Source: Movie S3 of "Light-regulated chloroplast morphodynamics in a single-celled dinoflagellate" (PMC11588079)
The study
The authors film the non-motile, crescent-shaped marine dinoflagellate Pyrocystis lunula (about 100 µm long, with a stiff cell wall) under controlled illumination, and measure and model how its chloroplasts behave under different light intensities and light sequences.

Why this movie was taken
It is one of the tests with a changing light sequence. One live cell is seen in transmitted brightfield (40x objective), with no stain or fluorescent marker and no drug treatment mentioned; chloroplast material absorbs light and looks darker than the background. According to the caption, 15 min periods of dim red light (0.4 mW/cm2; red filter, cut-on 625 nm) alternate with 15 min periods of white light (7.6 mW/cm2). The frames are greyscale, so the light colour is not directly visible, and the first and last frames shown carry no light label; which light comes first is not stated. Single panel. The printed clock runs from 0.00 to 74.55 min, on average about 9 s per frame. The length of the black scale bar is not given.

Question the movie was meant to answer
Does the distribution of the chloroplast material in the cell change when the light is switched, and if so, how and how fast?

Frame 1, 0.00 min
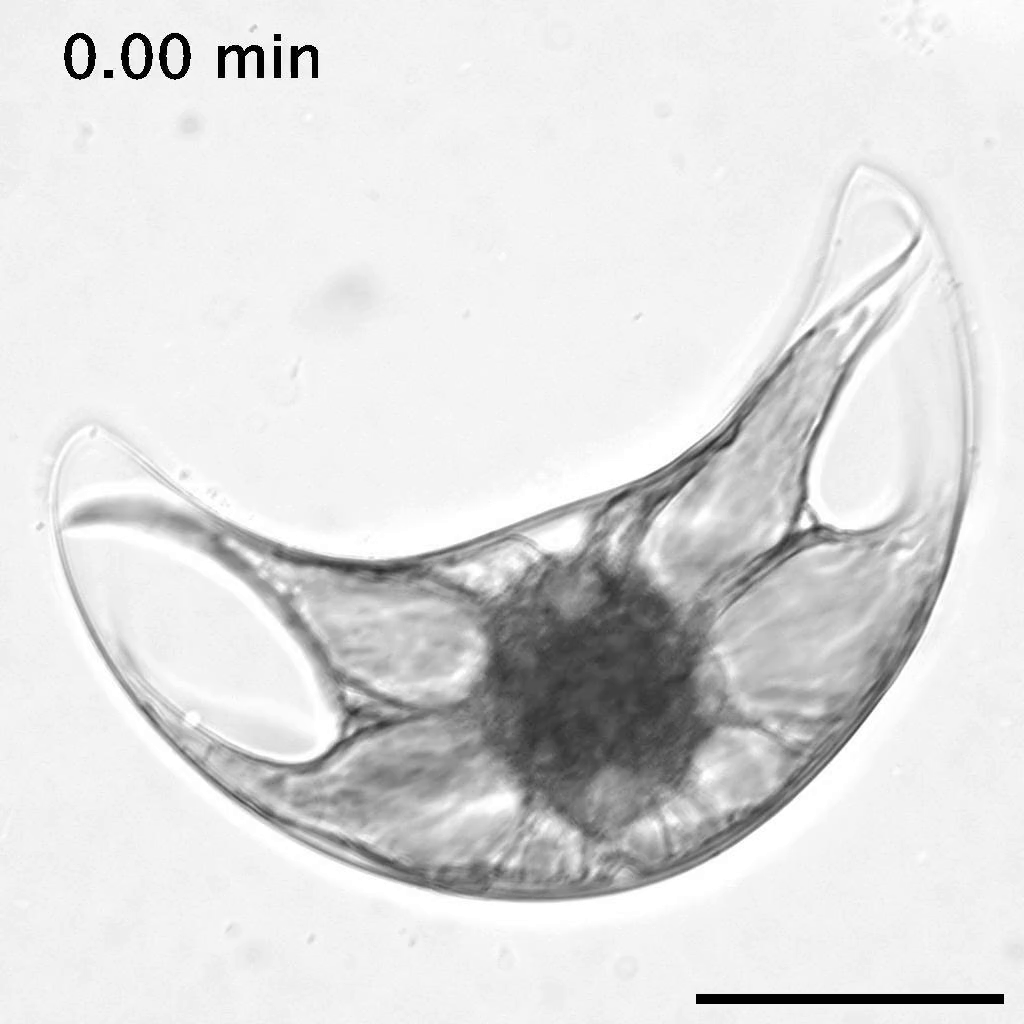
Pyrocystis lunula is a single photosynthetic cell that cannot swim or change the shape of its stiff wall, so it can adjust its light capture by moving its chloroplasts internally. In other work on this species, chloroplasts exchange places daily with the light-emitting scintillons, which lie at the periphery by night and at the centre by day [PMC7084563], and they also respond to light; the cytoskeleton is thought to drive this traffic. Spreading exposes more pigment to dim light, whereas clumping makes plastids shade one another and should limit damage in strong light. Alternating weak red and stronger white light asks whether this redistribution is reversible, and how quickly each direction runs.

Here the chloroplast material is only partly gathered. A dense central mass holds roughly two fifths of the cell's absorbance; the rest lies in dark strands running between paler, probably vacuolar compartments, in a thin absorbing layer along the wall, and in bands that reach almost to both tips. The large clear spaces in the two horns hold almost no pigment; they could be vacuole or gaps where the protoplast has drawn back from the wall. One frame cannot show whether material is moving inward, outward or resting, and without a light label this arrangement cannot yet be assigned to either light.

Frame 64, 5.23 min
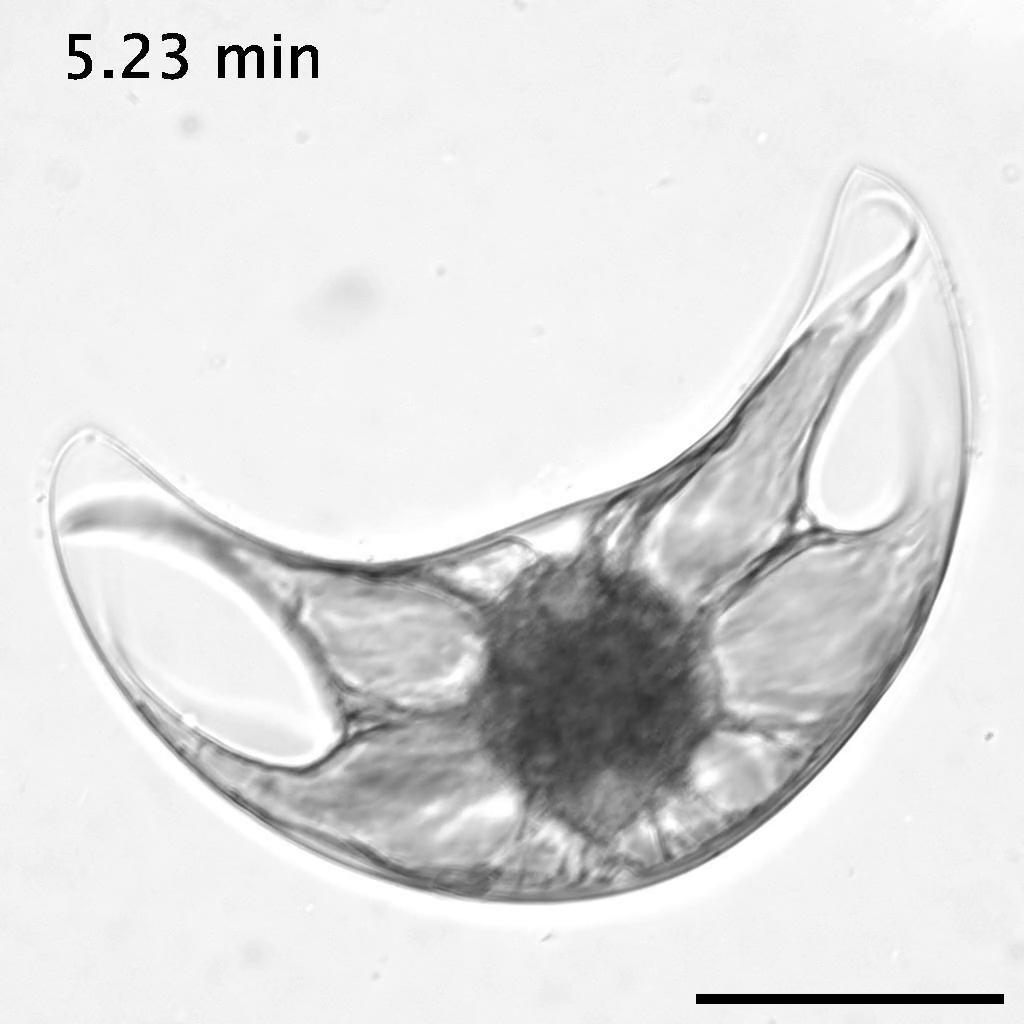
Over these five minutes the cell holds most of its chloroplasts in place: the dense central mass keeps nearly the same outline and absorbance, and its share of the cell's pigment does not change. One route is not at rest. In the narrower horn, a pigmented lobe beside the clear space slowly extends toward the tip, at roughly 0.01 µm per second if the cell is about 100 µm long, so the outermost part of that horn becomes darker; a slight focus change could add to this but would not by itself make streaks move in one direction. Elsewhere the mottling within the mass changes and some strands joining it to the wall thin or shift, while the main vacuole-like compartments keep their layout. Probably plastid-bearing cytoplasm still shuffles along cytoskeletal tracks, with inward and outward traffic balanced except at this tip.

This suggests a cell close to settled under the present illumination but still finishing a slow outward movement. It provides a baseline for the next switch: if the lights alternate every 15 min from the start of the clock, none has occurred yet. The arrangement still cannot be assigned to red or white light.

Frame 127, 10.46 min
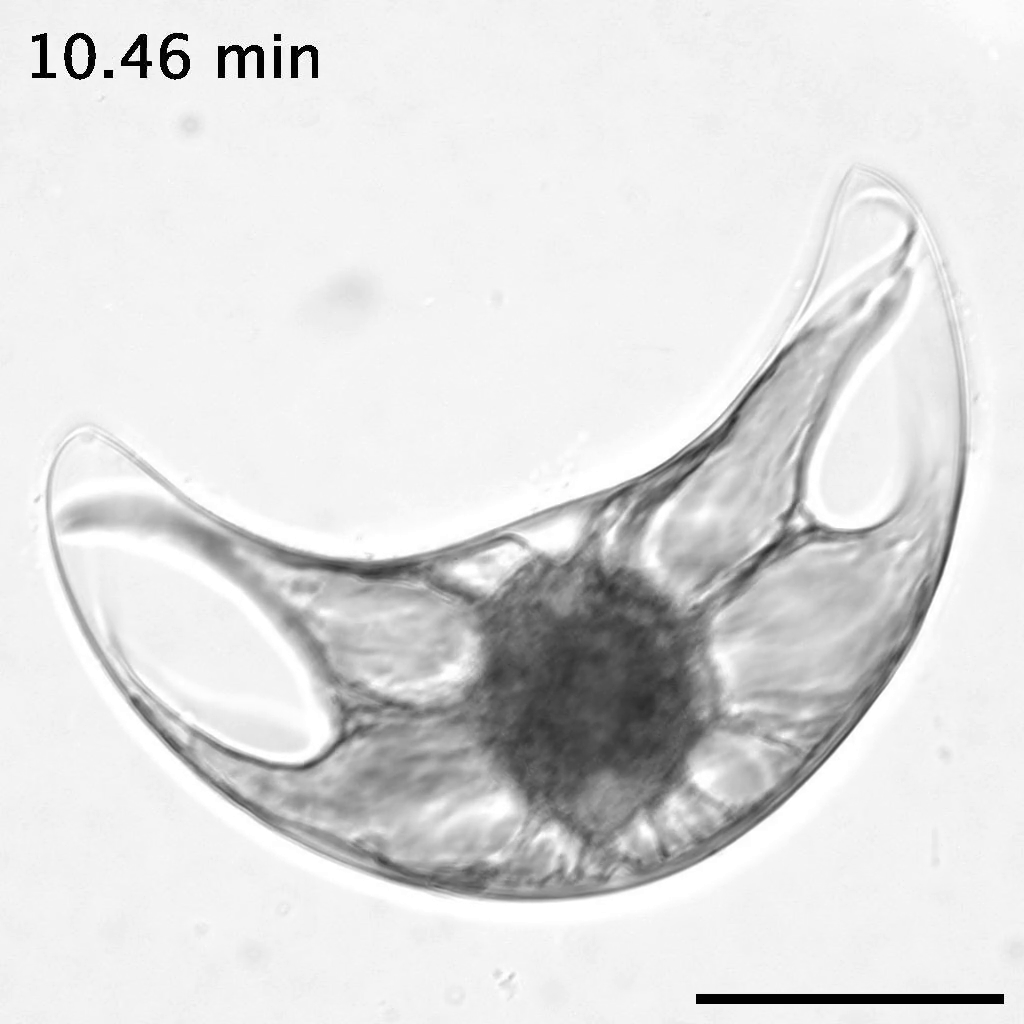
The cell keeps its central chloroplast mass unchanged, now for more than ten minutes, with its outline and strong absorbance steady. Within it the fine mottling keeps rearranging, yet two paler patches at its margins, facing the concave and convex walls, stay in place. Plastids there are probably thinner or partly displaced by another organelle, but brightfield cannot identify it.

The slow outward creep in the narrower horn continues: its lobe briefly draws back at about 6 min, then pushes on to meet the strand at the tip, and absorbance there rises further. The strands crossing the narrow gap to the convex wall shift and re-space slightly, while the larger strands and vacuole-like compartments keep their layout. This fits a stable cytoplasmic scaffold carrying small local movements, probably cytoskeleton-driven, with slight net export only toward that tip. Which light the cell is under remains unknown, but slow spreading is what a cell in dim light would be expected to do; a clear change after a switch would stand out against this baseline.

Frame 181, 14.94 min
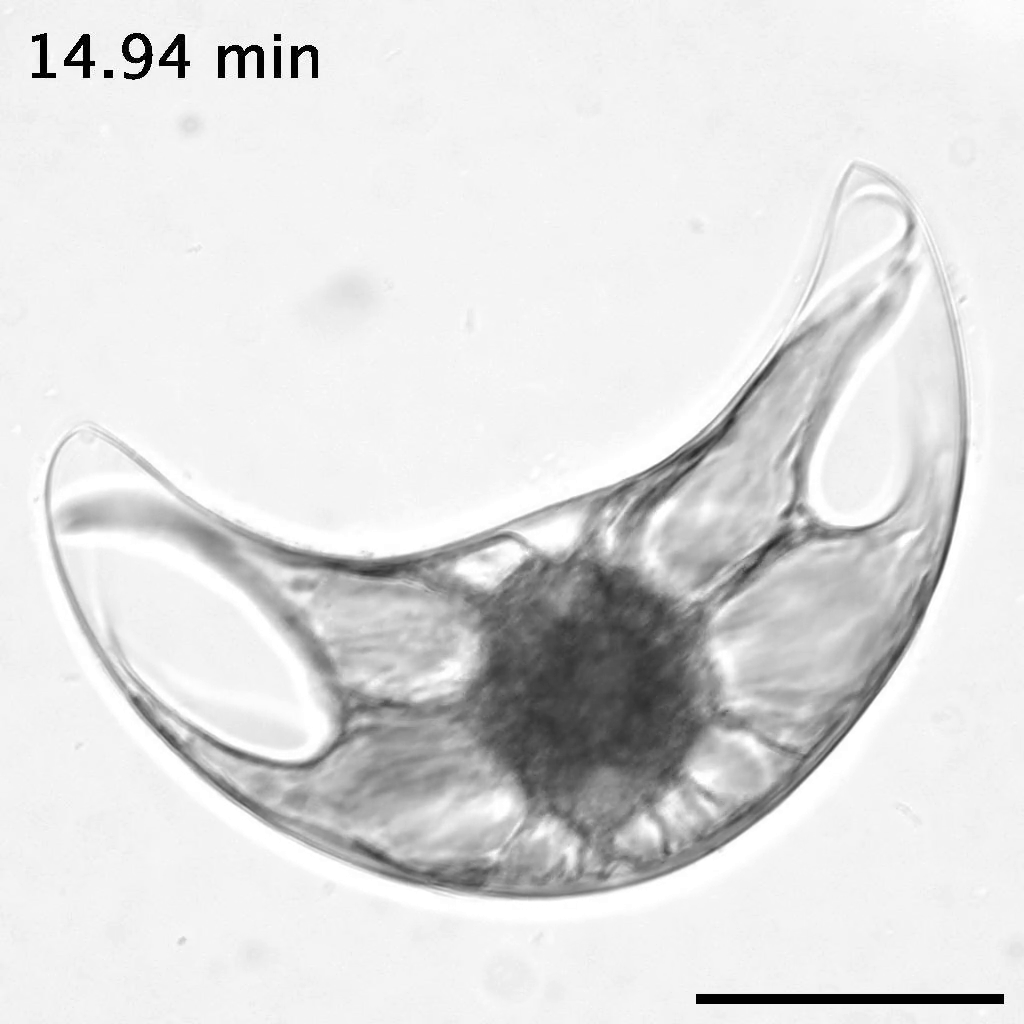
The cell ends its first fifteen minutes with its central chloroplast mass unchanged. The mass keeps the same extent and strong absorbance, its two paler margins persist, and the slow outward creep in the narrower horn has stopped: pigment near that tip now stays level. Only the fine mottling and the thin strands toward the convex wall keep changing: a few of these strands merge, sharpen or shift along the wall, while the thicker strands toward the tips stay in place. The cytoplasm is therefore still active, with local remodelling, probably cytoskeleton-driven, that carries no visible net load of plastids.

Such a long hold argues that this distribution is close to the cell's steady state under the present light, whichever light that is, rather than the slow start of a response. If the alternation began with the clock, the first switch is only seconds away, and any sustained redistribution soon afterwards could be timed against this flat baseline.

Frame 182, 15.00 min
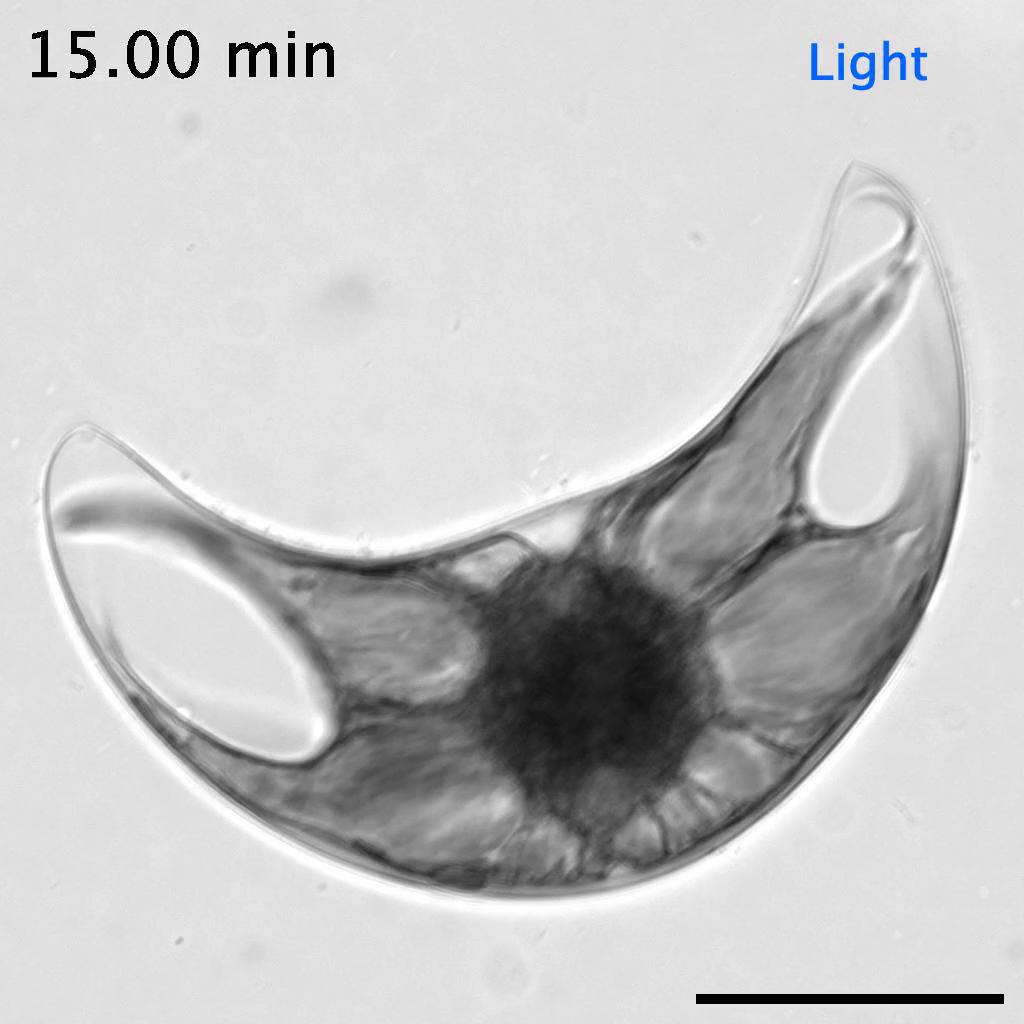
The cell has probably just met the stronger white light, since a "Light" label appears now. That would make the first fifteen minutes the dim red period and the partly gathered arrangement its near-steady state. Chloroplasts have not visibly moved in these few seconds: the central mass keeps its outline, and the strands and compartments hold their layout. The sudden deeper absorbance is best read as a change of illumination, not plastid arrival. White light includes blue-green wavelengths that dinoflagellate chlorophylls and peridinin absorb strongly [PMC4030626], whereas light beyond 625 nm mainly meets chlorophyll's red absorption; exposure may also differ.

The compartments around the mass and the bands in both horns darken relative to the nearly pigment-free clear spaces, so I would revise the earlier view of these compartments as simply vacuolar: thin layers of chloroplast material probably lie across them. The cell therefore had more pigment exposed outside the centre than it seemed, leaving material that could still be drawn inward. Any response must be timed from here, using movement rather than darkness.

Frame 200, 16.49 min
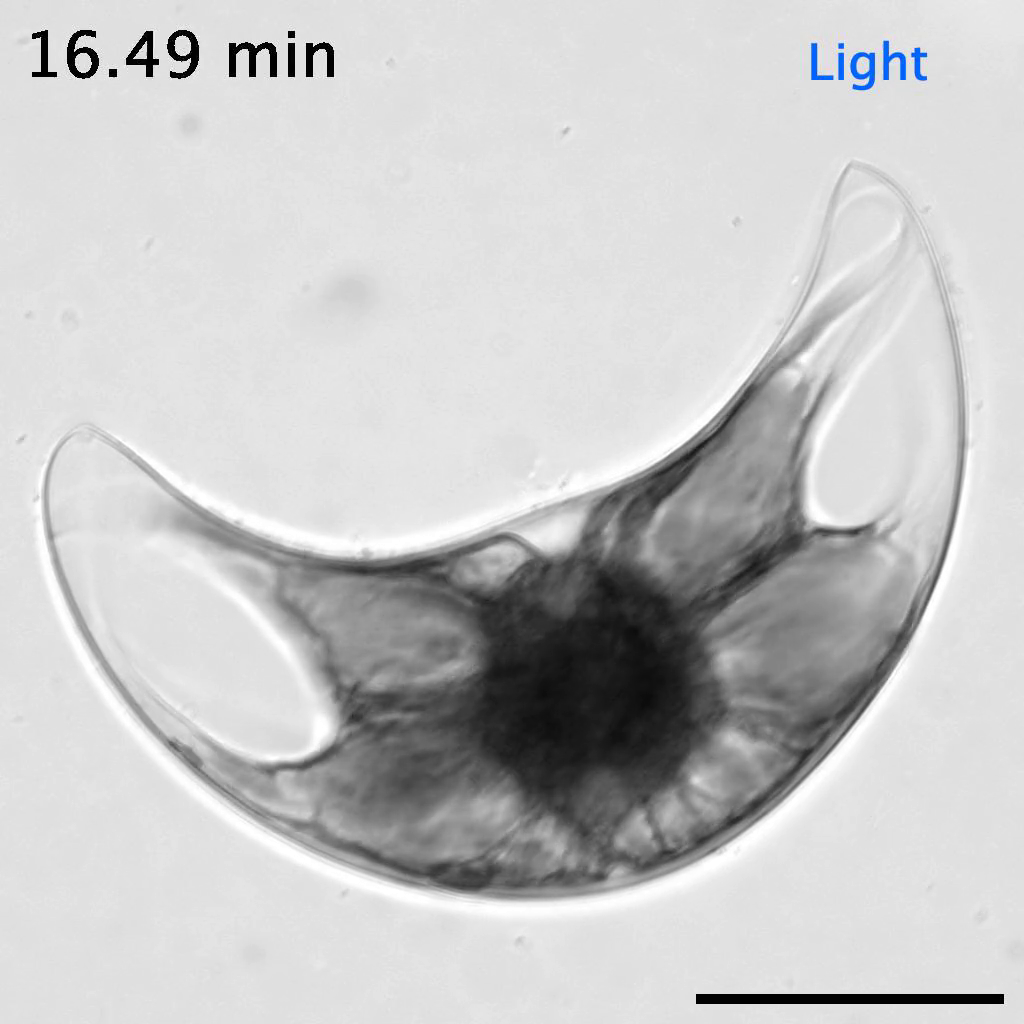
The cell has begun drawing its chloroplasts inward, away from the tips first. After about half a minute with little change, pigment in the narrower horn pulls back toward the centre, and by 16.49 min its edge has moved well down the horn. The opposite horn also loses its dark band along the concave side, and the thin layer on the convex wall retreats from both ends. Pale outlines remain in the vacated horns, so membranes or thin cytoplasm seem to stay behind while plastids leave.

Strands between the compartments thicken and darken toward the centre, consistent with inward traffic along them, but the central mass has hardly grown yet. Because material moves at steady illumination, this is real redistribution, probably light avoidance that increases self-shading. A photoreceptor signal activating cytoskeletal transport or contraction would fit the short delay, but neither is shown here. The speed of this withdrawal confirms that the quiet first fifteen minutes were a relatively spread, dim-light state.

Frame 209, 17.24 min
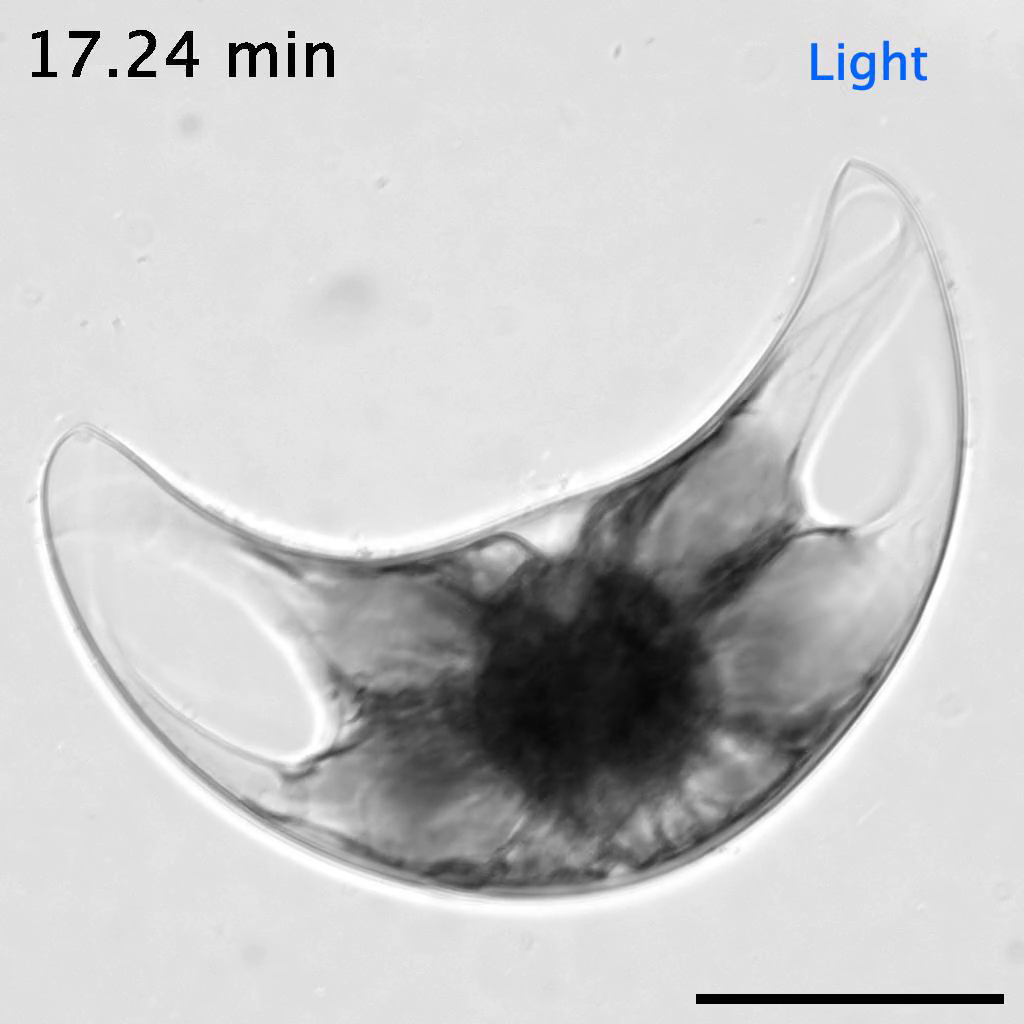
The cell's chloroplasts keep moving inward at a fairly steady pace, and the retreat has spread from the horn tips to the layers around the centre. In the narrower horn, the dark band along the concave wall has withdrawn toward the body and left only thin pale threads. If the cell is about 100 µm long, that edge moved at roughly 0.2–0.3 µm per second, a plausible speed for cytoskeletal transport. Pigment also clears from the outer ends of the compartments and along the convex wall, where the remaining layer breaks into clumps.

The strand between the two compartments beside that horn becomes a thick, dark bundle, probably a collecting route where converging plastids crowd together. The central mass is darker although its outline has grown little, so arrivals probably pack together or stack in depth. Its two paler margins do not fill in: they keep their absorbance while the mass around them deepens, so something there probably limits plastid packing. The large clear spaces keep their shape, which argues for plastid-bearing strands withdrawing through a persistent cytoplasmic framework, rather than the whole protoplast shrinking.

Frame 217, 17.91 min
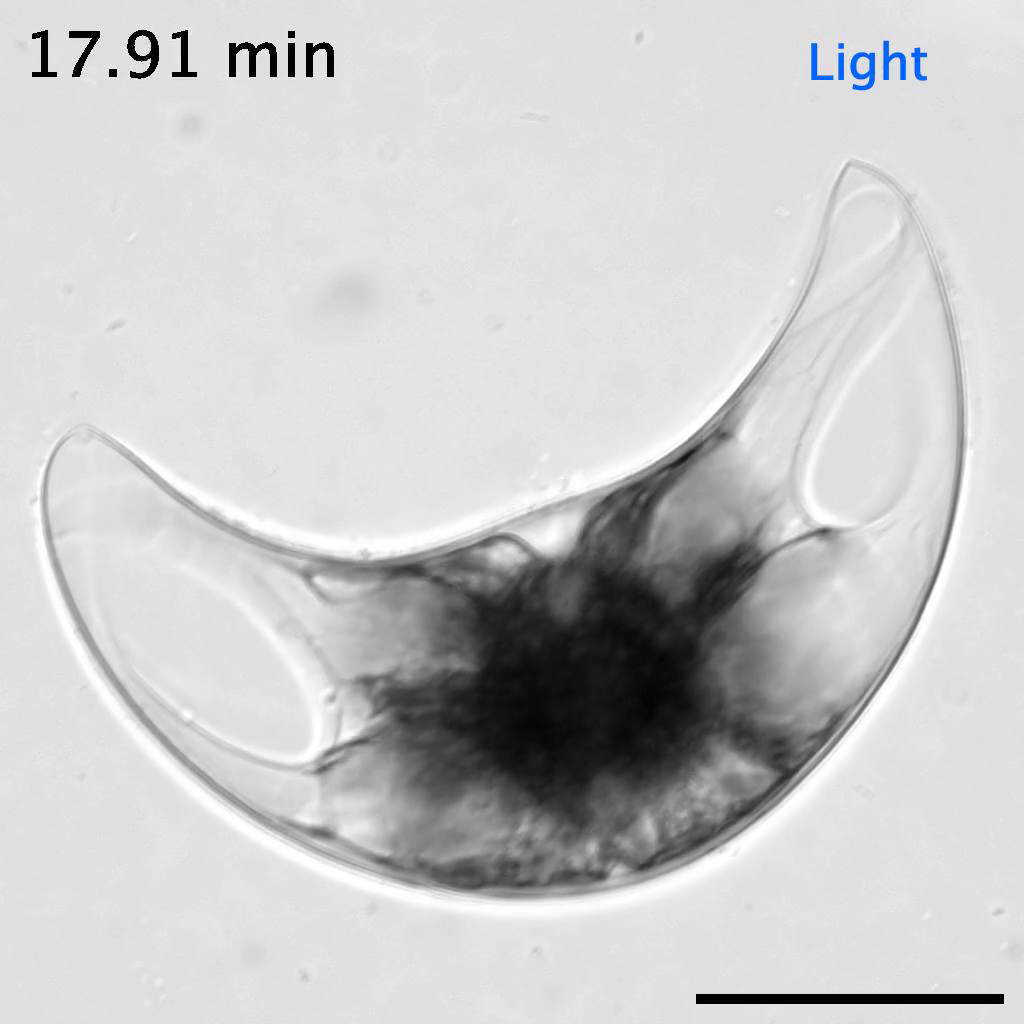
The cell's inward transport is now visibly enlarging the central mass. Its outline becomes broader and star-shaped, as strands from both horns thicken at their bases and merge with it, so arrivals no longer only pack into the existing outline. The bundle beside the narrower horn shortens toward the centre, its outer end leaving a thin thread still attached to the edge of the clear space. That thread is probably cytoplasm or membrane emptied of plastids, and could serve as a return track.

The compartments pale most at their outer ends, and the absorbing edge on the concave wall retreats further, at roughly 0.1–0.2 µm per second if the cell is about 100 µm long. On the convex side, pigment also clears toward the middle, while the gap below the mass fills with fine mottled material. Because the strands draw in as coherent bundles, contraction of a cytoskeletal network could contribute alongside transport of individual plastids; brightfield cannot separate these.

